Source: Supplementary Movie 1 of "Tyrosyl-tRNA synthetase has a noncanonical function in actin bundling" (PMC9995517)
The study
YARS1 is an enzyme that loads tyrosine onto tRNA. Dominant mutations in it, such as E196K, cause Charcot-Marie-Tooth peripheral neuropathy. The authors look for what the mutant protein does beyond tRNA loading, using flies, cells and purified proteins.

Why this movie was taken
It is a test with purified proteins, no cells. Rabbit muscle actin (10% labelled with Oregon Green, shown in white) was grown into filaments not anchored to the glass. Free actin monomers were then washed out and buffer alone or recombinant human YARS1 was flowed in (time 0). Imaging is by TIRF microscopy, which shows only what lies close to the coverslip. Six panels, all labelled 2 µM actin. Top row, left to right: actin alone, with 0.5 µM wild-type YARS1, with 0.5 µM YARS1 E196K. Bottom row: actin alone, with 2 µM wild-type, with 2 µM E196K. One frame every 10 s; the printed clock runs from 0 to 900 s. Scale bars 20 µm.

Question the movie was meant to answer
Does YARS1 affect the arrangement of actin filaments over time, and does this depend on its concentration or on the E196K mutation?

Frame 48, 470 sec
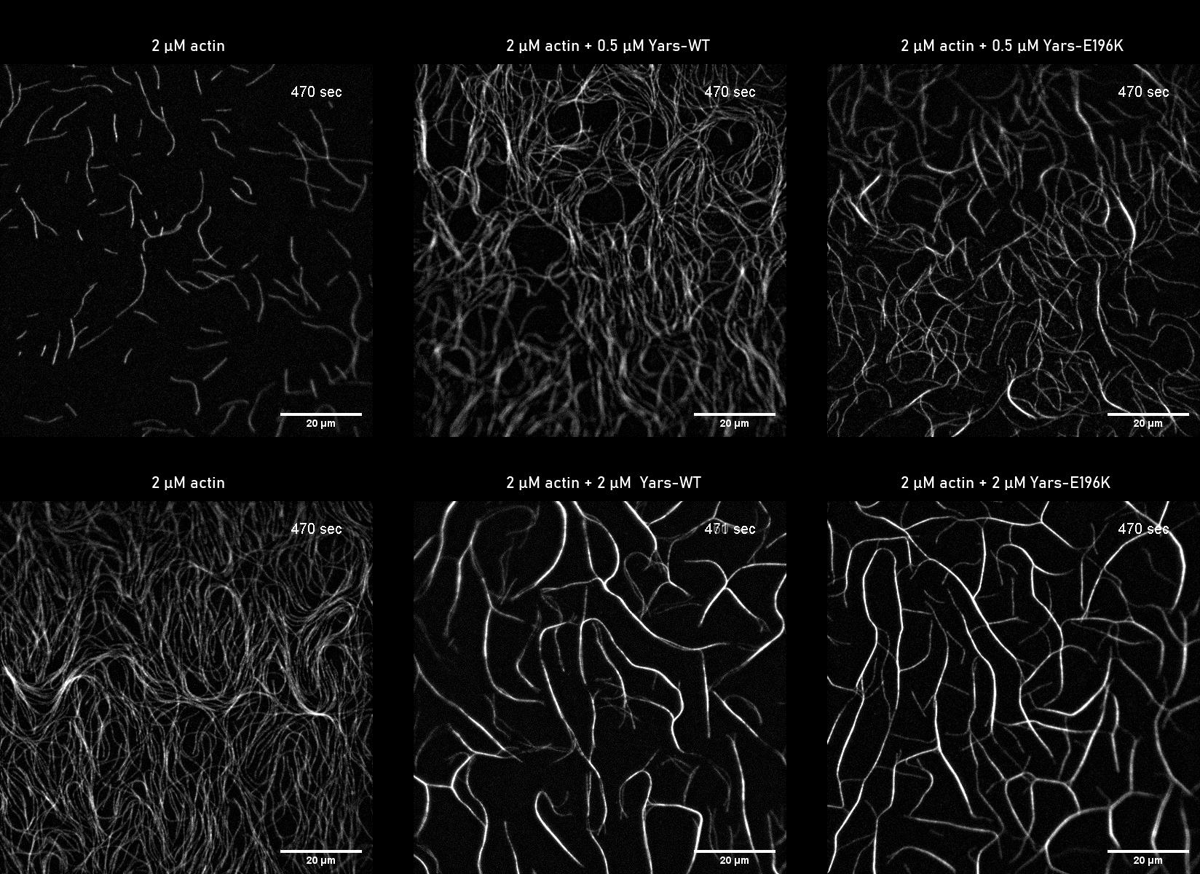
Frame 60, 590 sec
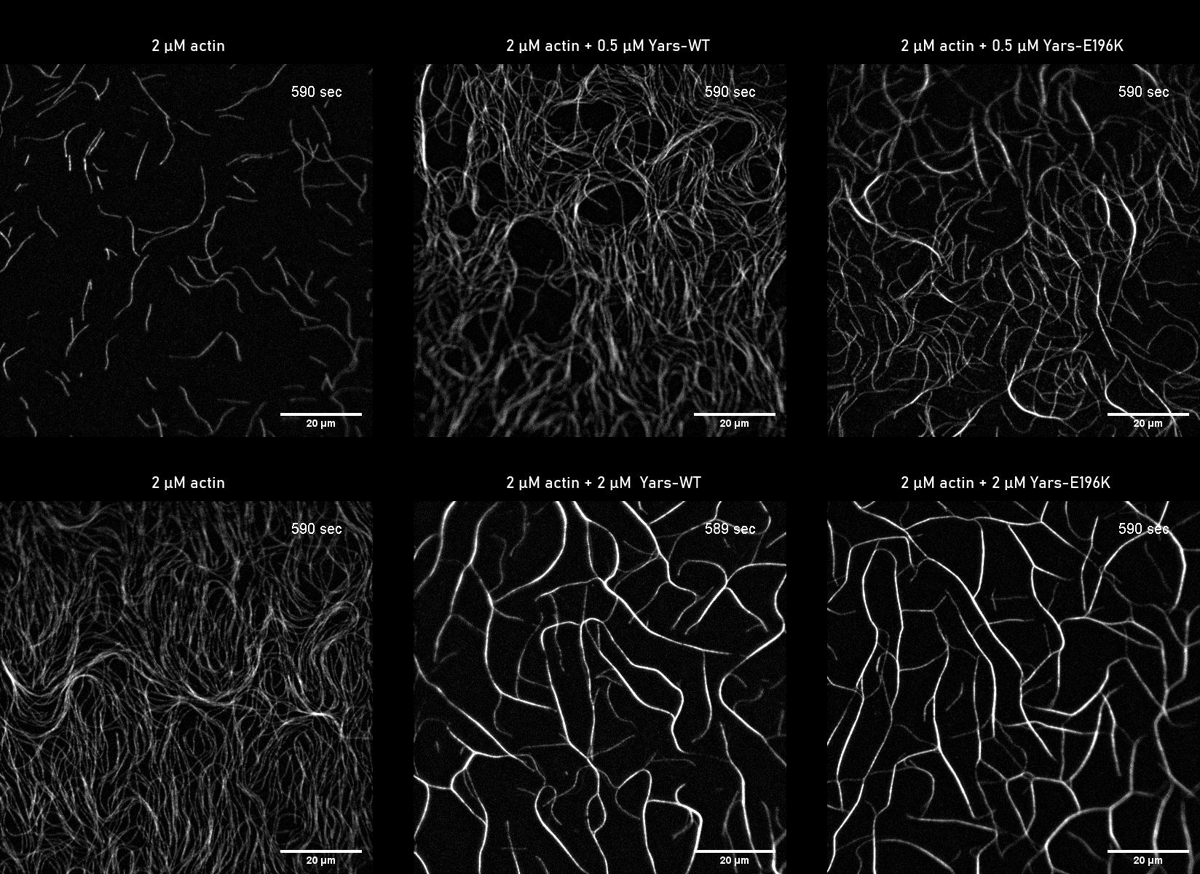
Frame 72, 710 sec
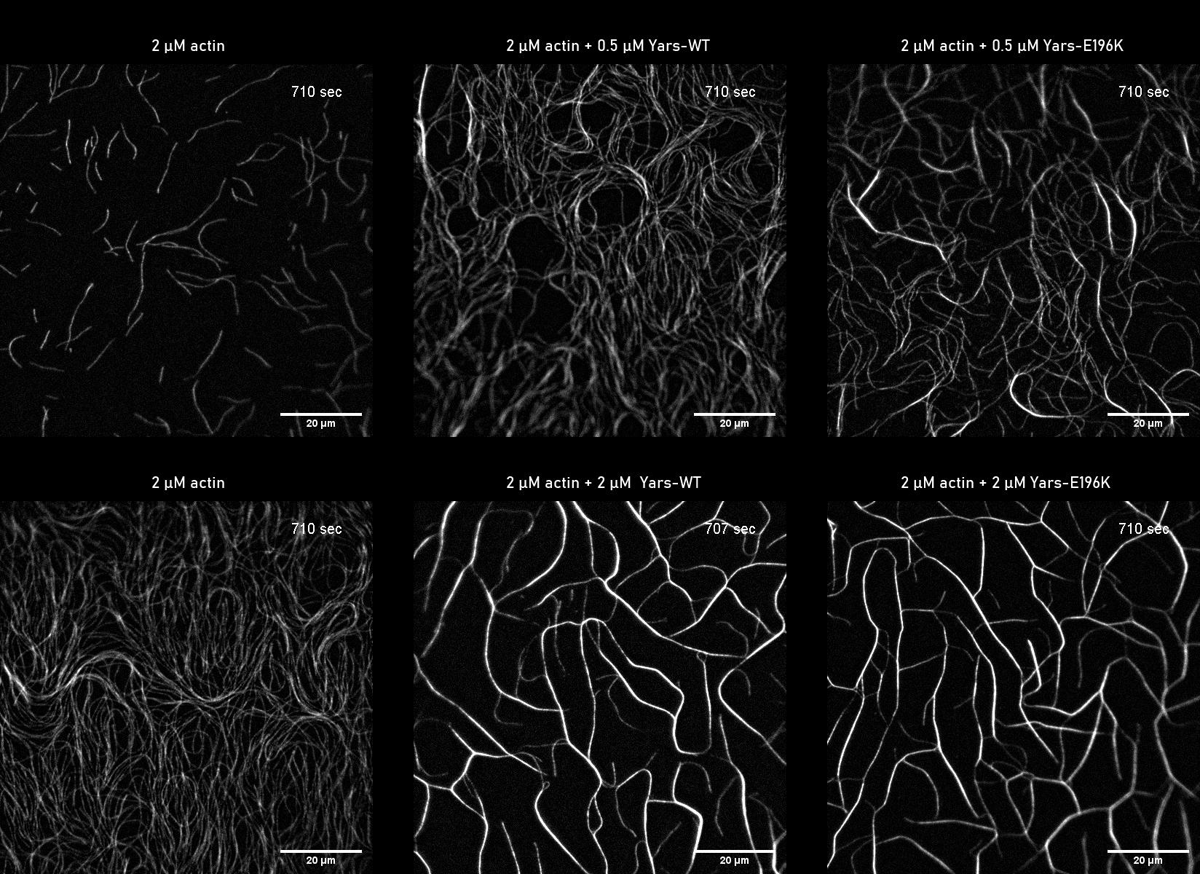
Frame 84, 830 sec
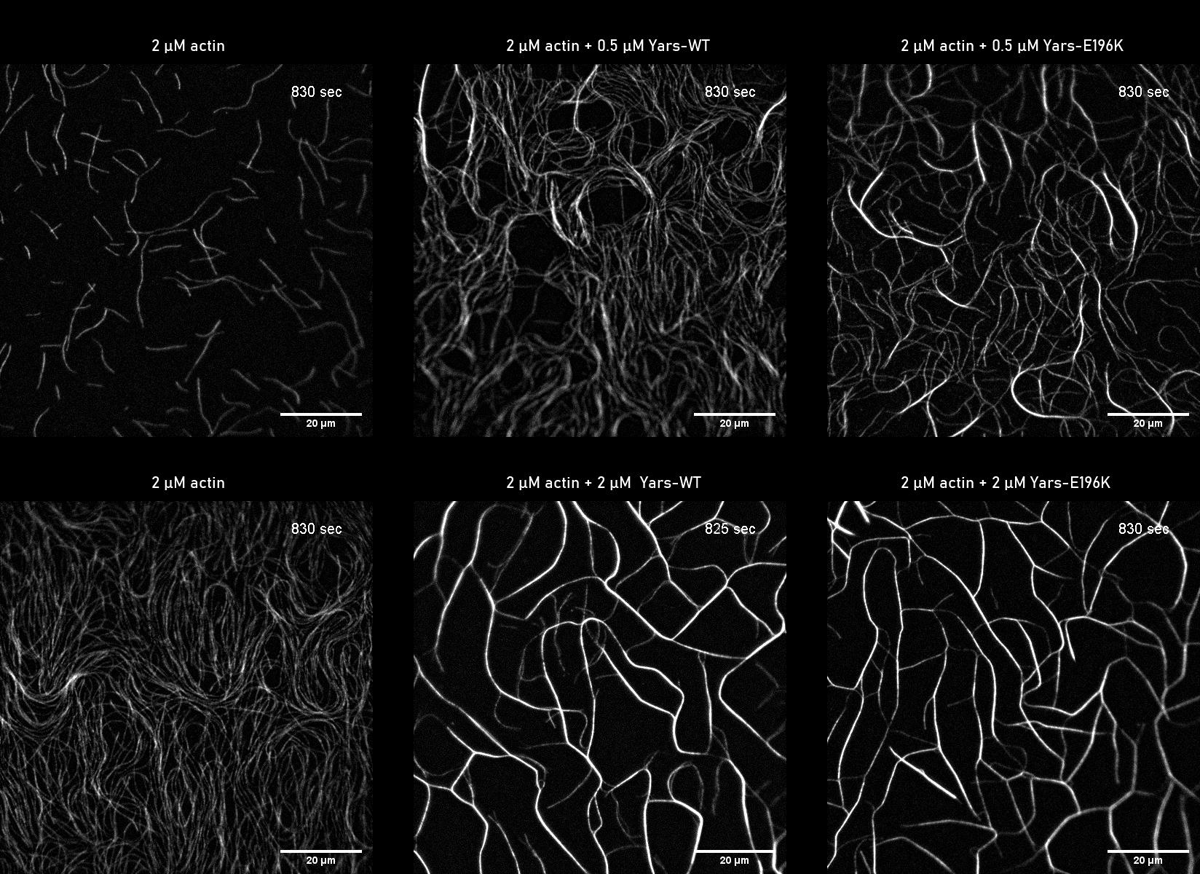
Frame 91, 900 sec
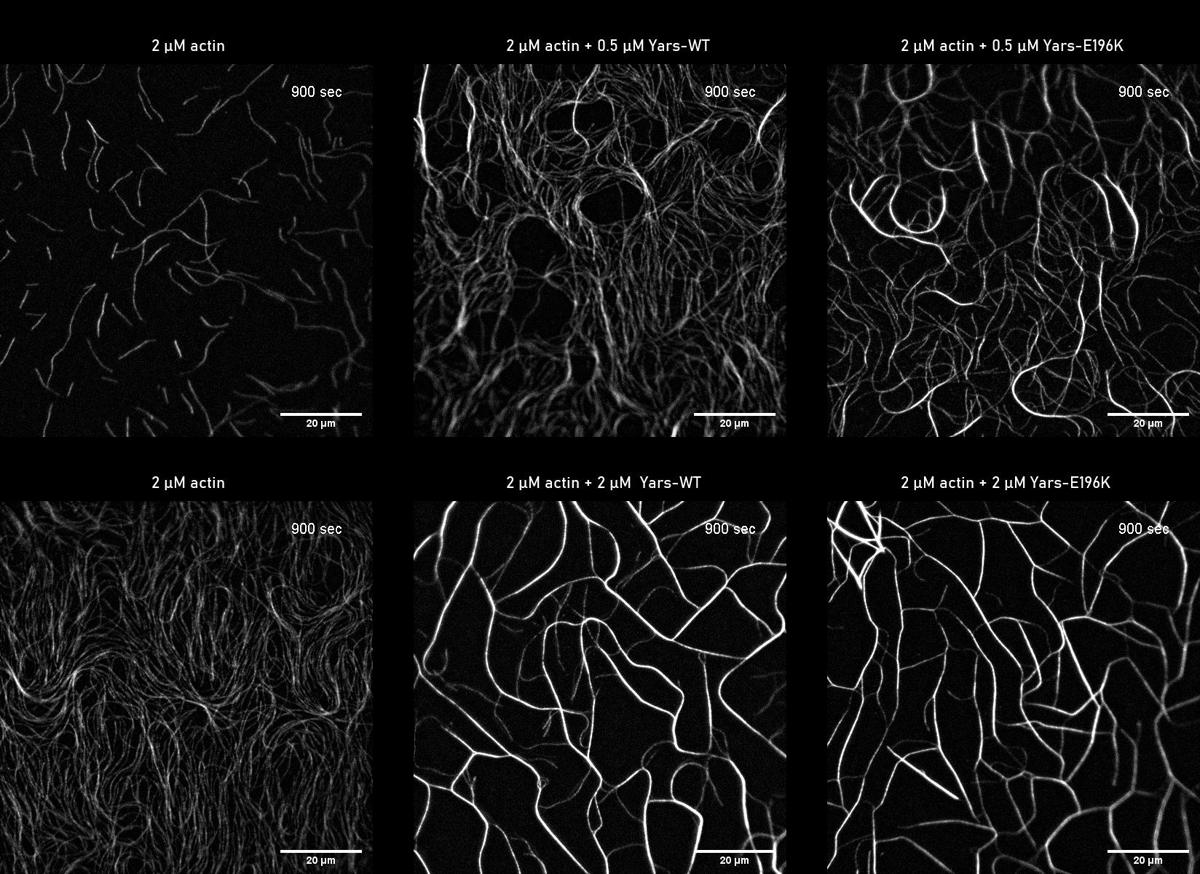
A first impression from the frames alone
Ready-made bundles extend across the network from one attached end within tens of seconds. Seen: a small hook becomes a bent strand that bridges two branches. Later a bright straight strand advances from a junction, meets an older bundle and then holds. My notes put both near 0.5-0.6 µm/s. They are bright as soon as they appear, with no thin-filament precursor in the focal layer. Established: with free monomer washed out, polymerisation should be far slower than this. Inference: a stiff bundle formed in solution is tethered at one end and lays itself down, like a closing zipper. This would be a second way to build the network, by adding whole bundles as well as recruiting single filaments. Alternatives are a tethered bundle tilting into the evanescent field, or fast zipping along a filament too faint to see.

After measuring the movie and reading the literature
Thick actin bundles appear ready-made and extend
In one field of actin with the mutant enzyme, two thick strands extended at full brightness across empty gaps within 20-40 seconds, faster than actin can grow, most likely because bundles already formed in the liquid above were settling onto the glass; the settling itself was not seen directly.

What is untested comes first: nothing in this file shows a bundle above the glass, so laying down from solution is an inference, and the mark test it needs is clear in only 1 of 2 strands.

What is seen is solid. In one 2 µM E196K field, 2 of 2 strands named by the first reader extend across empty gaps. Strand A goes from hook to bridge at 690-720 s, about 0.55 µm/s; strand B leaves a junction at 820 s and crosses an older bundle by 850 s, in uneven steps of about 3 µm and then at least 7 µm. Ahead of both fronts the straight path is at background, although a faint filament nearby is readily measured. Behind, the strand is at once as bright as old bundles, with a sharp edge.

The material did not grow there: that speed would need about 16 µM monomer, and 2 µM was added and washed out (established rates). For B, the branches at its root keep their brightness while local signal rises about 20%; one segment of the target bundle loses about 10%, too little to supply it. So most material probably entered from outside the focal layer. One other bundle appears whole at 770 s.

How it enters is less certain. In A, brightness marks stay in place as the tip advances, which fits laying down. In B the tests conflict and the root slides, so sliding remains open. Tilting is not excluded, because brightness is clipped. 'No thin precursor' must be narrowed: A's base follows a faint filament and B's gap held one earlier.

No genotype claim survives. Bright sudden pieces number 12 in 2 µM E196K against 2 in 2 µM wild-type and 0 in actin alone, but in one field each, as fragments, and at low threshold the controls have more. The wild-type field ends with more very bright pixels.

The paper does not describe the events in what I read. Fig. 2g at 15 min contains strand A and part of B, unmarked; the Supp. Fig. 5f image could not be opened. Methods warn of 'stickiness' and use 0.5% methylcellulose, which can itself bundle actin. Joining of preassembled bundles is known for fascin. What is left is a modest new case and a caution: a rising grey value may include bundles arriving from solution.

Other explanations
1) Tethered bundle tilting as a rigid rod (0.2). For: natural for a stiff rod. Against: fronts fall in 0.5-1.1 µm with a flat level behind; clipping could hide a mild gradient, so not excluded.
2) Lengthwise sliding in from out of plane (0.25 for B, 0.05 for A). For B: uneven jumps, moving root, mark test mixed. Against in A: fixed marks.
3) Peeling or sliding of in-plane material (0.07). Against: B's root branches do not dim. For: a 10% loss in one target segment, too small to supply a strand of about 800 per unit length. Not measured for A.
4) Fast zipping along a filament too faint or too high to see (0.1). For: A's diagonal base and the earlier filament in B's gap. Against: straight paths at background while a faint filament reads 28-50.
5) Polymerisation (under 0.01): too slow by established rates.
6) Splice, focus or drift (0.02): no duplicated frames, neighbours stay put.

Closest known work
Nearest, opened: PMC9479110 (passages), TIRF of fascin bundling. Same: filaments zipper together, and bundles grow by adding filaments or by coalescing with preassembled bundles into connected networks. Differs, and all that is left as new: a preassembled bundle extending into view from one end across an open gap, with YARS1, in 2 strands of one field; not described in the passages read.
Opened: PMC2443286 (passages), methylcellulose at 0.2% or more bundles 9.5 µM actin by itself. Same additive (0.5% here). Differs: no YARS1, no landing kinetics.
Seen as search openings only, not opened: PMC10924227, PMC12402178, PMC8662701, PMC10046292, PMC3281059. Breitsprecher 2011, cited in PMC9479110 for zippering, not read.

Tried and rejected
Polymerisation: rejected by rate. Donor at B's root: rejected. Faint filament on the straight parts: not found, with a positive control. Duplicated frames: none. Fixed marks against sliding: a check had no grid control, a check crashed, checks give clear for A, mixed for B. Genotype effect: dropped. Counts favour E196K only at high thresholds, and the 2 µM wild-type field ends with MORE very bright pixels (2.9% against 2.0%) despite fewer sudden pieces, so sudden arrival is not needed for a thick network. My first report said 9 pieces 'after 770 s'; the bins support 'after 700 s'. It also said neighbours do not dim without naming the 10% fall in one target segment; both corrected.

